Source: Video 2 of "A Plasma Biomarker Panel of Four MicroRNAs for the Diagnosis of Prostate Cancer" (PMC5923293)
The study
The authors measure microRNAs in blood plasma from men with and without prostate cancer, then test in cultured human prostate cancer cells what raising the level of one of them, miR-152-3p, does to growth and migration.

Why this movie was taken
It is one of a pair (Videos 1 and 2) from the proliferation assay in LNCaP cells. About 15,000 cells were plated per well of a 96-well plate, left for 4 h, then transiently transfected with either a miR-152-3p mimic or a non-targeting negative control mimic. The caption does not say which treatment this file shows; by order it may be the miR-152-3p mimic, but this is unsure. It is a single panel of greyscale, label-free images of living cells from an IncuCyte live-cell imager; no fluorescent marker is mentioned. Images were taken every 2 h for about 72 h; the printed clock runs from day 0, 0:00 to day 3, 0:25. Scale bar 300 µm.

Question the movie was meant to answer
How do the area covered by cells and the shape of the cells behave over three days under this treatment?

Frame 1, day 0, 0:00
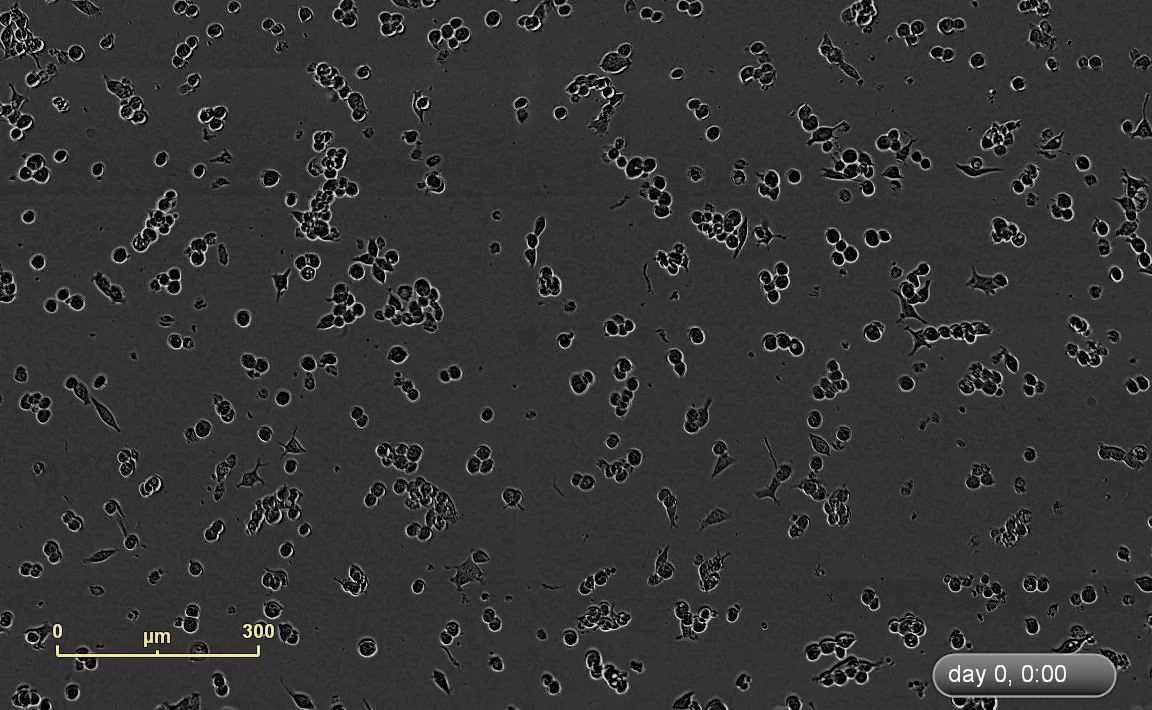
LNCaP cells, an androgen-responsive line from a lymph-node metastasis of human prostate cancer, are at an early stage of settling onto the plastic. Most are still round, with a sharp bright rim because a thick, weakly attached cell bends light strongly. A minority have begun spreading into flat triangles, spindles or star shapes with thin processes, which implies that integrin adhesions are forming and actin is pushing the edge outward. Many cells sit in chains and grape-like clumps; LNCaP are known for weak attachment to culture plastic (PMC4223027), so these could be incompletely separated cells or ones that met while settling. Small fragments between them are probably debris from dead cells.

The experiment probes how a transfected small RNA alters growth. A miR-152-3p mimic would load into Argonaute and repress matching mRNAs. DNMT1 was reported as a direct target in LNCaP (PMC4116499), though another prostate cancer study could not confirm this (PMC5870254). The control mimic should have no intended target. Which one these cells received is uncertain. Any target protein should fall only over many hours, so this frame is essentially a baseline: sparse cells and much bare substrate. Covered area can then rise through spreading as well as division; LNCaP double in about 36 h (PMC4223027), so early gains need not mean proliferation.

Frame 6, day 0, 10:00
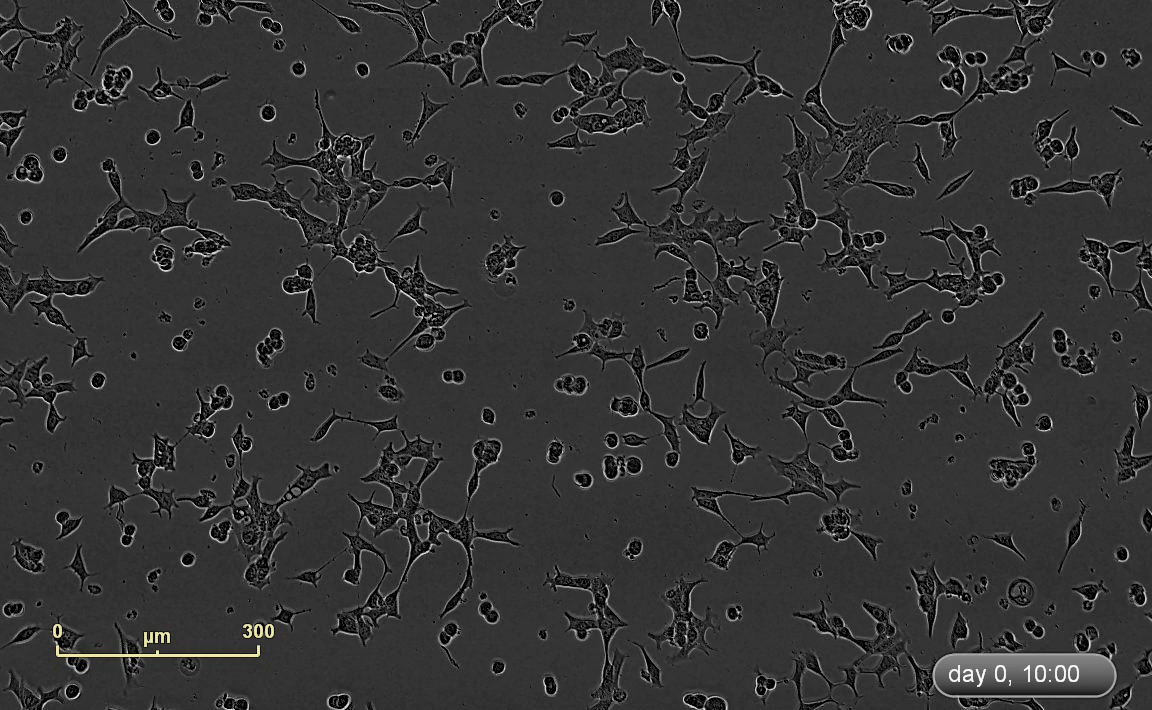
The LNCaP cells are converting from loosely held spheres into anchored, polarised cells, so the rise in covered area comes mostly from spreading. Within the first 2 to 4 h, rows of round cells flatten into spindles and triangles and lose their bright rims; some compact groups of four or so hold out to about 6 h before opening up. Integrin adhesions and Rac-driven actin growth probably push the edges out, while actomyosin pulls the cell body into concave, star-like outlines.

By 8 to 10 h, spread cells form branching chains joined by long thin processes, with bare plastic between them. Cells shift position and meet, so migration as well as the original clumping builds these networks; cadherin contacts probably stabilise them. Many single cells, pairs and tight clusters remain round, perhaps slow to attach, stressed by transfection or dying. Spreading this early probably reflects recovery from plating more than microRNA action, and net proliferation cannot yet be judged.

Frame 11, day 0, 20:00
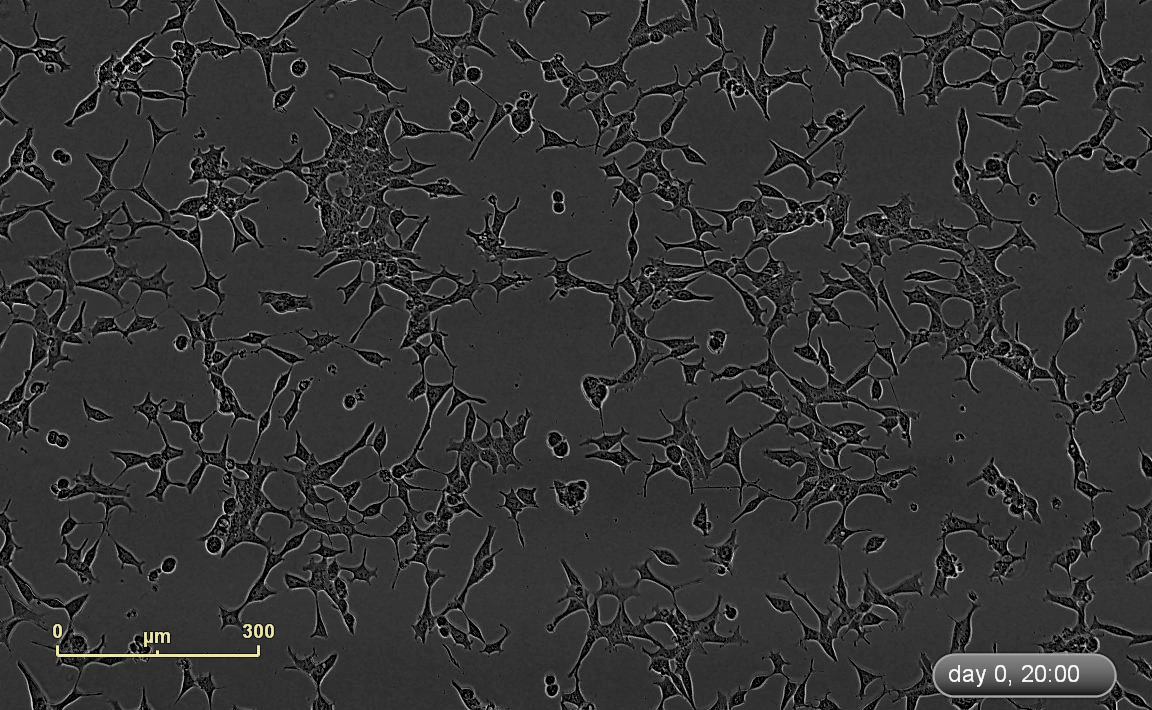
Late-attaching LNCaP cells have now joined the spread population. Most round singles and pairs give way to spindle and star shapes, mainly by 16 h, so most of the round cells I suspected might be stressed or dying were probably just slow to attach. With adhesion nearly complete, the later hours are mostly rearrangement: neighbouring chains meet and consolidate into flat islands linked by thin bridges, leaving lanes of bare plastic. Motility probably brings cells together and cadherin contacts hold them, though contacts remain changeable.

One cell gives a good candidate for division. At 12 h its flat body sits at the end of a broad link. By 14 h a bright, tightly paired doublet occupies that site, and the link has thinned into a straight tether about 125 µm long; by 16 h two small spindle cells lie there side by side. The cell probably rounded up for mitosis, left its process anchored as a retraction fibre, and produced two daughters that respread. In other cells such fibres guide the spindle (PMC7614879). Two-hour spacing still allows another pair to have moved in. Part of the tether persists at 20 h.

Covered area has grown from about 32 to 43%, still largely by spreading. A few other bright round cells and doublets could also be mitotic. Either mimic may be acting by now, but neither adhesion nor motility is visibly blocked.

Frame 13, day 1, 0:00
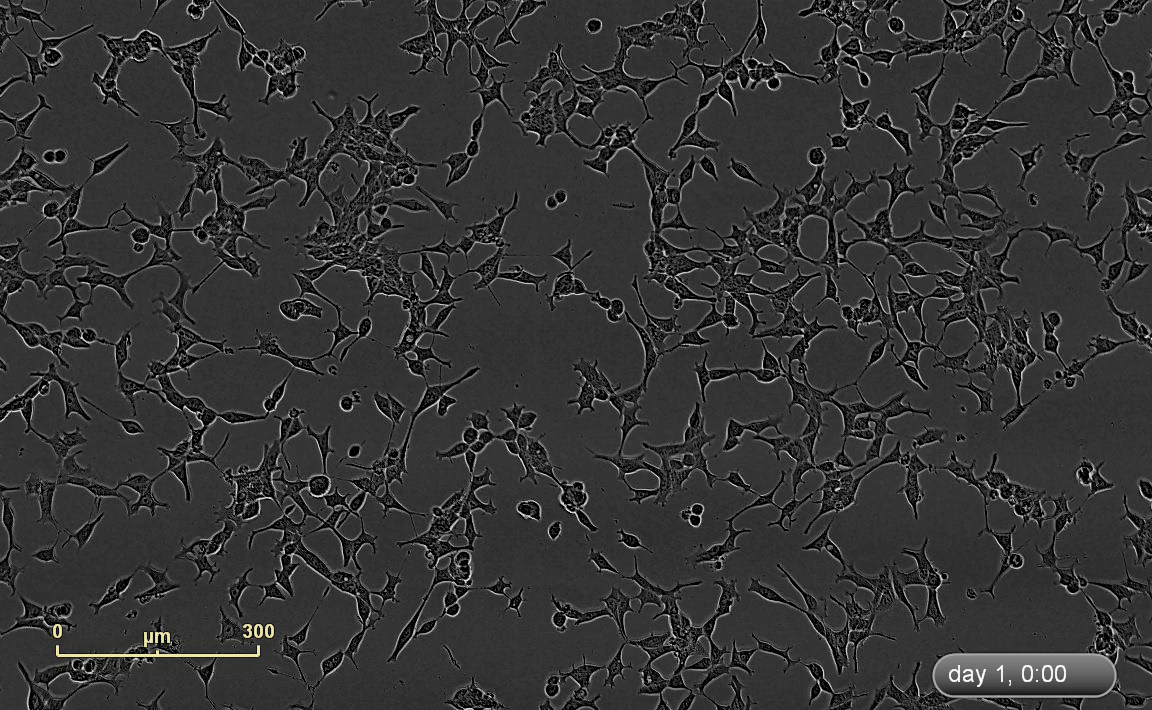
The LNCaP network is remodelling while it keeps gaining ground slowly: cells break and remake contacts, and covered area rises from about 43 to 46%, close to the pace of the first 20 h. Beside the large bare area, a chain of cells stretches by 22:00 into bodies joined by a long thin process, then comes apart by 24:00, leaving a wider gap. Nearby, an isolated compact clump gains thin bridges to spread cells on both sides. Actomyosin tension and crawling probably pull weak links apart, while new protrusions and cadherin contacts make others. The broad island also loosens, so the earlier consolidation was partly reversible.

Two round doublets sit almost unchanged in open plastic throughout. Mitosis usually takes about an hour, so these are probably poorly attached or dying cells, not dividing pairs as I had allowed. By contrast, a large round cell appears within a spread group at 22:00 and is gone by 24:00, which fits mitotic rounding, though its daughters cannot be identified. A much larger sphere, about 33 µm across, appears at 24:00 in the lower left network, where only flat cells lay at 22:00; mitotic rounding of an unusually big cell or swelling could explain it. Motility clearly continues under this mimic; its effect on growth remains unresolved.

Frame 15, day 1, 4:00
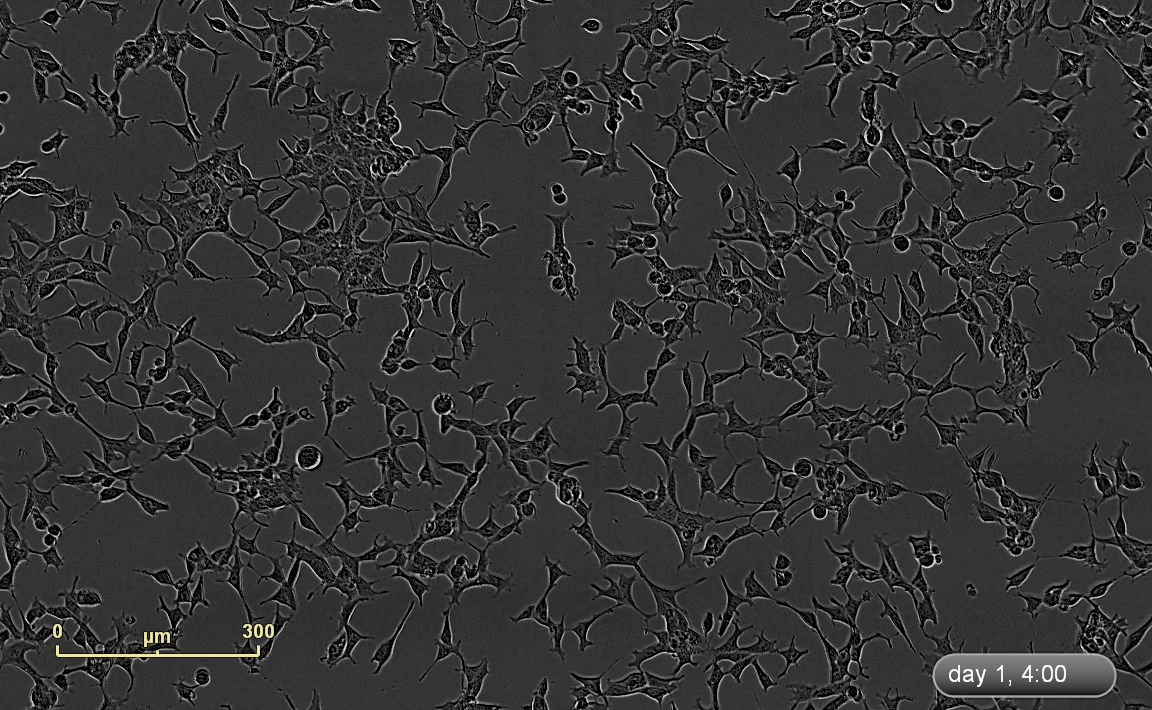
The LNCaP cells are still pulling their network apart and gathering it elsewhere, while more of them round up and cover grows. The cells that bridged the large central gap lose both links by 2:01, and by 4:00 they form an isolated, narrow file. Toward the opposite bare area, a chain breaks from its neighbours, bunches, and stays tied to other cells by thin processes; a nearby loose group packs into a dense column. Actomyosin contraction at cadherin contacts, outcompeting weak substrate adhesion, probably drives both changes.

Several large, smooth round cells newly appear among spread cells, and one close pair of similar size appears where no such pair was seen at 2:01. These are good candidates for mitosis and new daughters, though unproven. The sphere about 33 µm across persists throughout, too long for ordinary mitosis, suggesting mitotic delay, polyploidy or swelling. Of the long-lasting round doublets, one remains, but another now looks angular and flattening, so my "poorly attached or dying" reading does not fit every doublet. Covered area rises from about 46 to 51% despite these local contractions, and since most cells are already flat, division probably contributes.

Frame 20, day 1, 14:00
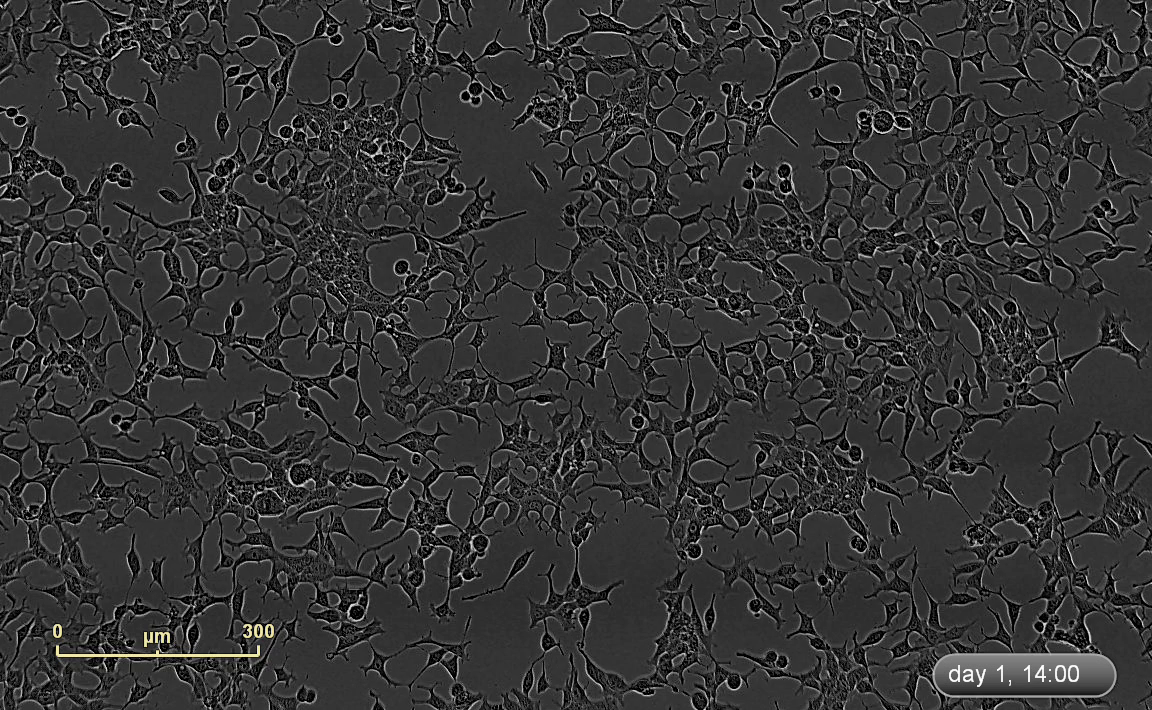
The LNCaP population is now probably growing, not just rearranging: cells cover clearly more plastic, up from about 51 to 67% in ten hours, and the networks hold more and apparently smaller spread bodies, with the bare spaces between them narrowed. Because most cells had already flattened by 20 h, spreading can no longer explain most of this gain. Division is the likeliest source, with some immigration from outside the field. Round cells and doublets keep appearing at changing sites, as mitotic rounding would produce, though at this density none can be followed through division.

Contacts remain dynamic. The isolated file in the central gap is absorbed into the neighbouring network by about 8:00, and cells later narrow or bridge the lower gap. A bright, rounded cluster above it at 8:00 has largely flattened by 12:00 but rounds up again by 14:00, suggesting reversible contraction rather than death. The giant sphere persists, now ringed by spread cells, making normal mitosis still less likely.

Growth is therefore not arrested under this mimic. The paired well began at similar cover but reaches only about 51% by this time, so this is the faster-filling of the two.

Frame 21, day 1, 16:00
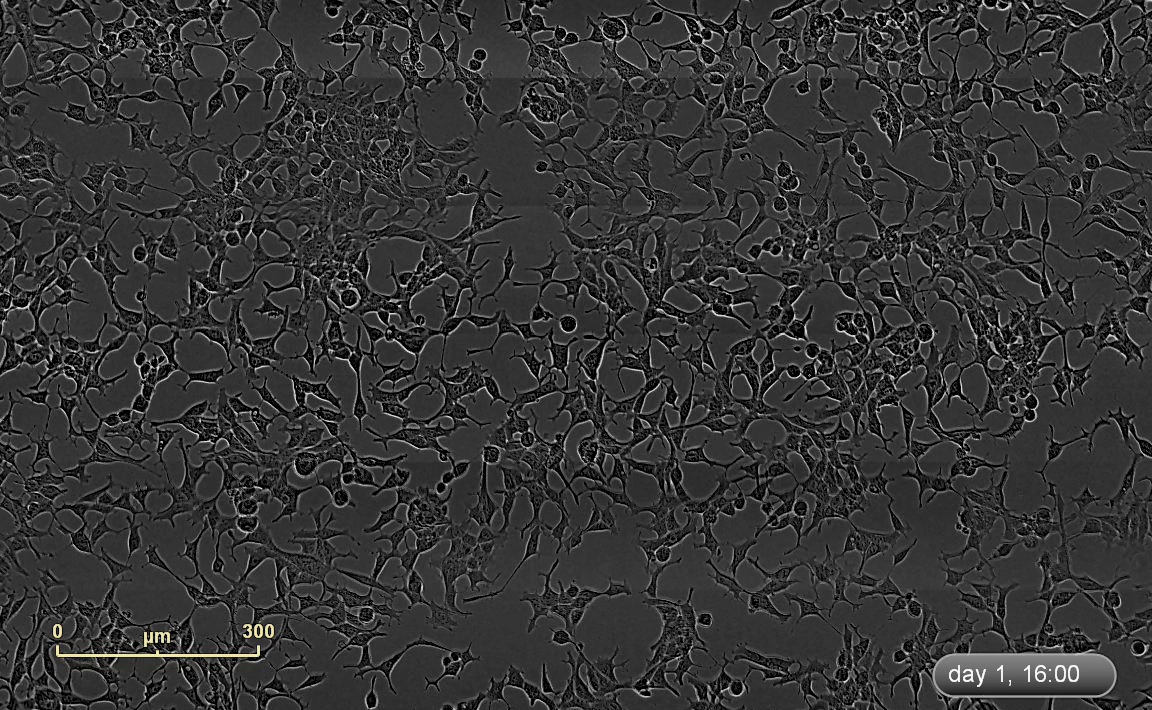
The LNCaP cells are spreading their network more evenly over the plastic while more of them round up. In the central area, a densely packed island loosens, and cells and thin bridges partly fill the bare space above it. Crawling probably drives this, since two hours is too short for division alone to redistribute so many cells. At the lower gap, what seems to be the previously isolated spindle cell now reaches the group above it, still trailing a long process, as expected if its front advances before its rear adhesions release.

One spread cell is replaced in place by a large, smooth, isolated sphere, and the large round cell below it has gone, with only flat cells there now. Both changes fit entry into and exit from mitosis, though no daughters can be assigned. New round clusters nearby could be daughters or temporarily contracted groups. Near the upper edge, a second giant sphere, about 35 µm across, replaces a long, broad spread cell, which probably rounded up whole. The first giant persists. Covered area still rises, from about 67 to 70%; fainter cell edges in some bands reflect uneven image contrast, not thinning.

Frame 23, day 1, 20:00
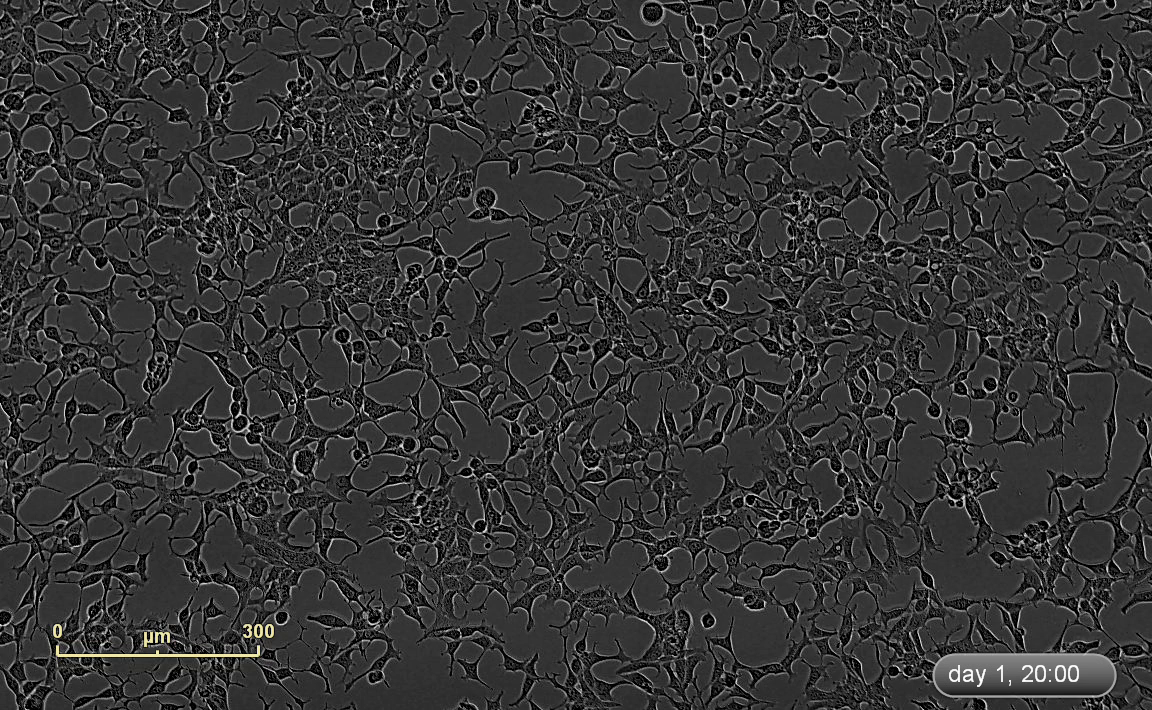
The LNCaP cells are still adding cover, from about 70 to 77% in four hours, while local contraction opens and closes gaps. The central lower gap that had resisted filling is now mostly bridged by spread cells, yet a new bare space opens to one side of it, so redistribution by crawling and pulling still accompanies probable growth.

Contraction is reversible in some groups. A grape-like cluster and a row of round cells flatten by 18:00, while two groups in the lower side gap pack into knots that persist at 20:00. Cells beside that gap draw out straight links at 18:00, and by 20:00 a taut file over 100 µm long borders it. Actomyosin tension between anchored ends probably straightens it.

The isolated sphere seen at 16:00 has gone by 18:00, as expected for mitotic exit, and large spheres now appear at new sites. Some look oversized, so not all need be normal mitoses. Both giant spheres persist, each surviving far longer between frames than ordinary mitosis would allow.

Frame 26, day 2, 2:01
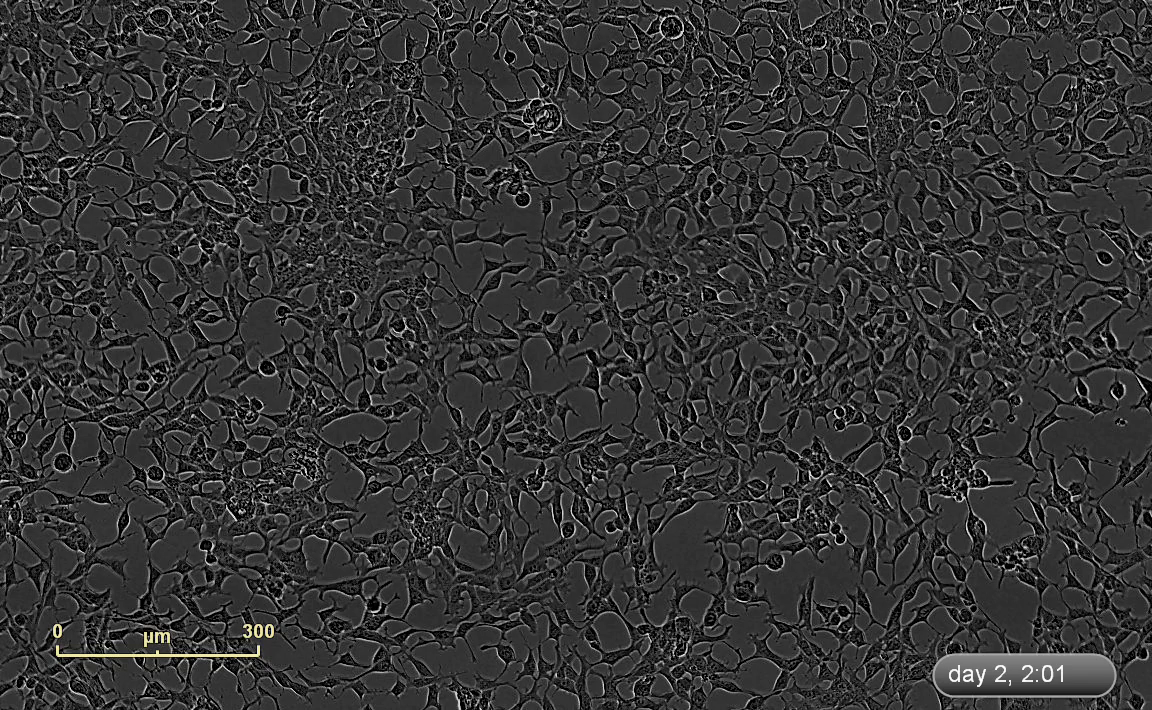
The LNCaP population keeps filling its network, probably by continued division, with cover rising from about 77 to 84%, while crawling and contraction still open and close individual gaps. The remaining bare patch beside the central lower area is crossed by spread cells by 22:00 and stays covered, but a wide space reopens just below it by 2:01. The taut file beside the side gap has gone by midnight, so that tensioned link was short-lived.

The two knots there have diverging outcomes: the upper one loosens slightly, puts out a straight process by midnight, then packs tightly again by 2:01, while the lower one opens only partly. In the upper field, a cluster present for many hours tightens into a ball about 60 µm across. Cadherin adhesion and actomyosin probably outcompete grip on the plastic here.

The first giant sphere, round for about 22 hours, is last seen at 22:00; by midnight a bright granular patch takes its place and remains at 2:01. A very large sphere in the upper central space also lasts to midnight, then a smaller round cell and granular cluster occupy its place. Death after a failed mitosis is a possible cause, though breakdown or granular re-flattening cannot be told apart. The second giant is unchanged. Close round pairs at new sites fit recent divisions, unproven.

